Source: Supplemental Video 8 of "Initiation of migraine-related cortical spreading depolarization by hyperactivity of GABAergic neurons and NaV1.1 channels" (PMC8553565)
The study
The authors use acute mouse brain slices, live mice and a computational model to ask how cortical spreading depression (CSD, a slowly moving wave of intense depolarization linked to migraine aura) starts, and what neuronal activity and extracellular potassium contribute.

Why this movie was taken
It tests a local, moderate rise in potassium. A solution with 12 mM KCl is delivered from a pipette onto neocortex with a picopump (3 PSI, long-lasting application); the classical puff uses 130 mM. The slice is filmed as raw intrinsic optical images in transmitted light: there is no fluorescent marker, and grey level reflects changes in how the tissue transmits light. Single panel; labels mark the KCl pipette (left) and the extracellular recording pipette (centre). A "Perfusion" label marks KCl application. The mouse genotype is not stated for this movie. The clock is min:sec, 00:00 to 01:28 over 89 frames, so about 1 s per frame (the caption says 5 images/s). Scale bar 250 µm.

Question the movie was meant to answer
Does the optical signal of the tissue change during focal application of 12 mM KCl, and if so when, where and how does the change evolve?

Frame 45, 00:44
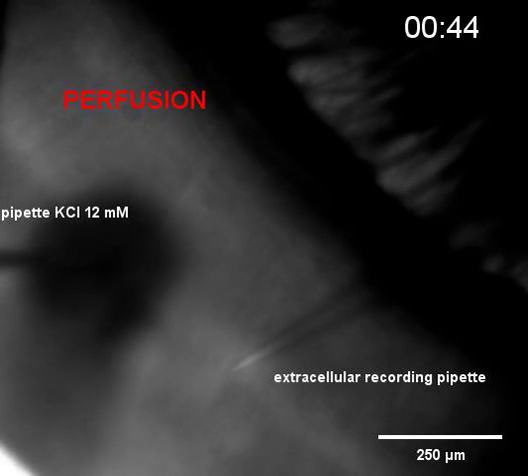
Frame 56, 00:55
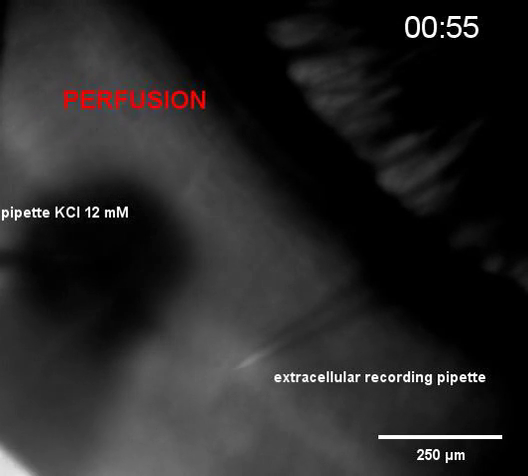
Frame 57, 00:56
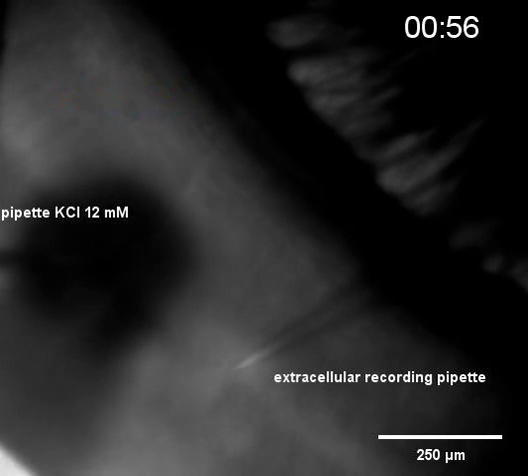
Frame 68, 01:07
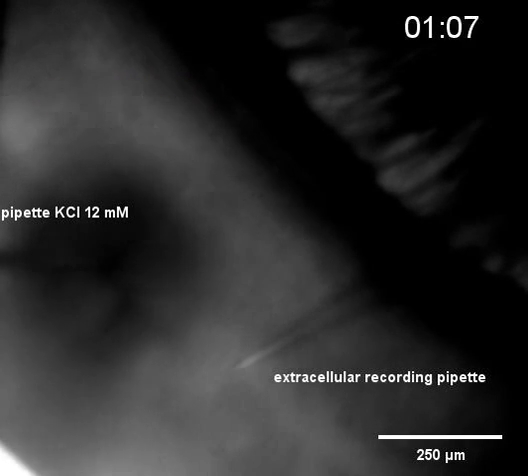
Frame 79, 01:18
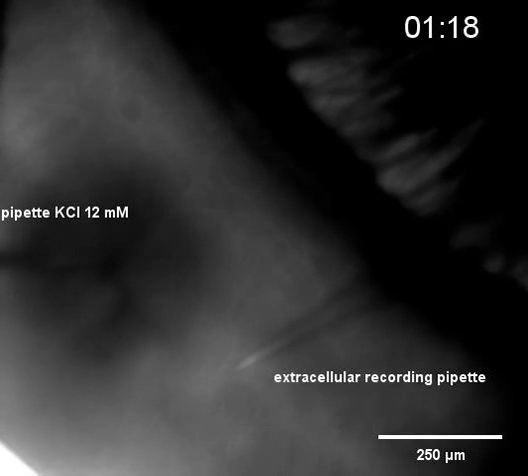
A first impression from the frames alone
The wave may have ignited several seconds before its first visible sign, near the haze surge at about 00:52. At 01:07 the front was measured as an arc of about 540 µm radius moving at 2.0–2.2 mm/min. If speed was constant and the wave began at a point, it started near 00:52, about 40 s after application began. That precedes the pale patch and the loss of the label at 00:56. The 180 µm patch, extrapolated the same way, gives about 00:53. The notes record a brief darkening surge through the haze near 00:52. It could be the final load that triggers ignition, a dark optical precursor of ignition, or an unrelated burst of dye. Early ignition would also explain how the operator could stop in the same second the patch appears. A front that starts from a finite volume would move the estimate later, so a start at 00:56 is not excluded.

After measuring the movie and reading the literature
Earlier wave start is an extrapolation error
In this one movie, a potassium-triggered wave in a mouse brain slice seems to start four seconds early only if it is traced back to a point at constant speed; no wave is seen before a patch about 0.18 mm wide brightens at 00:56, and the dark "surge" at 00:52 looks like a streak of injected dye in the stream over the slice.

When 12 mM potassium is applied to cortex for some 40 s, a bright spreading-depression wave leaves the loaded tissue. Tracing the late front back to a point, the first reader obtained 00:52 and noted a dark surge then. Did the wave begin four seconds before it is seen? This is one wave in one slice, with no voltage trace, so only the optical start can be tested.

The reader's numbers hold. At 01:07 the front is about 540 µm from a centre 160 µm from the KCl tip, moving at 2.06 mm/min. Constant speed from a point gives 52-53 s. That assumption fails: it is the worst of four models for 3 of 3 centres, and the other three date the start to 55.2-56.9 s. The front slows, so later segments give earlier false starts, down to 49.1 s.

The origin was tested directly. A wave begun at 52 s should brighten successive rings at 53, 54 and 55 s; 0 of 3 do. At 56 s the same tissue brightens by about 0.09-0.13 log units through the same dye. Artificial brightening of that size inserted in the raw frames is detected in 6 of 6 ring tests, and half that size also in 6 of 6; a quarter in 5 of 6. So dye did not hide a normal wave. The patch, about 175 µm wide, appears within one frame. Whether it ignited together or spread fast from a point and slowed cannot be told: both fit.

Two of the four other movies opened were measured. Some point fits precede the stimulus in Video 2 (5.1-7.0 s, KCl at 8 s) or the first arrivals in Video 6 (32-34.5 against 34.3-34.6 s); other windows do not. Video 2 does not slow early, so slowing is not claimed as a rule.

The surge is real. It spans about 240 µm of plume edge in one frame, over five times faster than the wave, lies along the stream, misses the origin, partly reverses, and recurs larger at 00:59. Fast Green was in the pipette, so dye is the natural reading. Against dismissing it, it is the only such streak before the wave; a triggering role is untested.

The source shows success rate and injection area only (Figure 8E; supplement). PMC10408042 already reports neuronal depolarisation before the steep optical rise. I judge the 00:52 start an artefact of point extrapolation, about 85%.

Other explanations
1. Wave started at about 00:52 from a point, hidden by dye: about 3%. For: constant-speed fit, 52-53 s. Against: worst model; an injected wave of real amplitude would have been detected through the dye.

2. Electrical ignition seconds before the optical rise: about 10%. For: PMC10408042 has early depolarisation and a small slow optical rise first; a rise below about 0.03 per second could be missed. Against: there the steep rise coincides with the CSD depolarisation; source Figure S6E (light-triggered CSD) shows the sharp K+ rise leading the voltage shift by only about 0-2 s in the initiation area; a fixed lag cannot make fit and patch disagree.

3. The 00:52 surge is an optical precursor, or the final load: precursor about 3%; triggering load untested, perhaps 10%. For: it is the only dark streak above 3 sd between 24 s and the patch, 3-4 s before ignition. Against: it misses the origin disc, lies along the stream, partly reverses, and recurs after ignition.

4. The patch is only dye wash-out: about 3%. Against: it becomes an expanding ring continuous with the wave in dye-free tissue while the dark halo keeps growing to about 60 s.

5. Operator foresaw ignition: cannot tell. Label steps are 1 s; application lasted "until CSD induction", and the label may have been placed off-line.

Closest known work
Nearest opened: PMC10408042 (passages). Mouse cortical slices, threshold high-KCl puffs: steep optical rise 7.4 ± 0.5 s after the puff, coinciding with the late depolarisation, after a small slow non-propagating rise. Same: a pre-ignition phase between KCl and wave. Differs: brief puff with intracellular recording, no back-extrapolation. Left as new here: nothing biological, only that this movie's early date comes from the fit.

PMC8553565 (source; passages, figures and supplement): slow K+ build-up before CSD; no timing for this movie.

PMC12136302 (opened, passages): same group, slice CSD about 2.2 mm/min, close to the late speed here; passages read do not discuss early speed.

PMC7393358 (opened, passages): KCl waves in vivo spread less uniformly than optogenetic ones; does not test start time.

PMC12613364 (not opened): KCl initiation in a migraine mouse line.

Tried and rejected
- Free-centre fits: t0 50.1-61.7 s by window and measure; not a dating method.
- Upward and down-right sectors: cross dye and the 00:59 streak, non-monotonic arrivals.
- Video 8 edge track of a check, and a check edge values from 65 s on: locked on unrelated tissue; discarded.
- "A patch must have ignited all at once": dropped as a firm claim, because a point start with quadratic slowing fits almost as well (rms 0.33-0.49 s) and at one centre is within 5 AIC units of the best.
- "Plume edge flickers routinely": dropped; only two episodes exceed 3 robust sd.
- Early slowing as a general rule: dropped. Video 6 edge slows from 98 to 53 µm/s, but its peak-arrival windows do not slow clearly; Video 2 pauses near 150 µm and then speeds up to about 49 µm/s.
- Videos 5 and 7 only viewed.

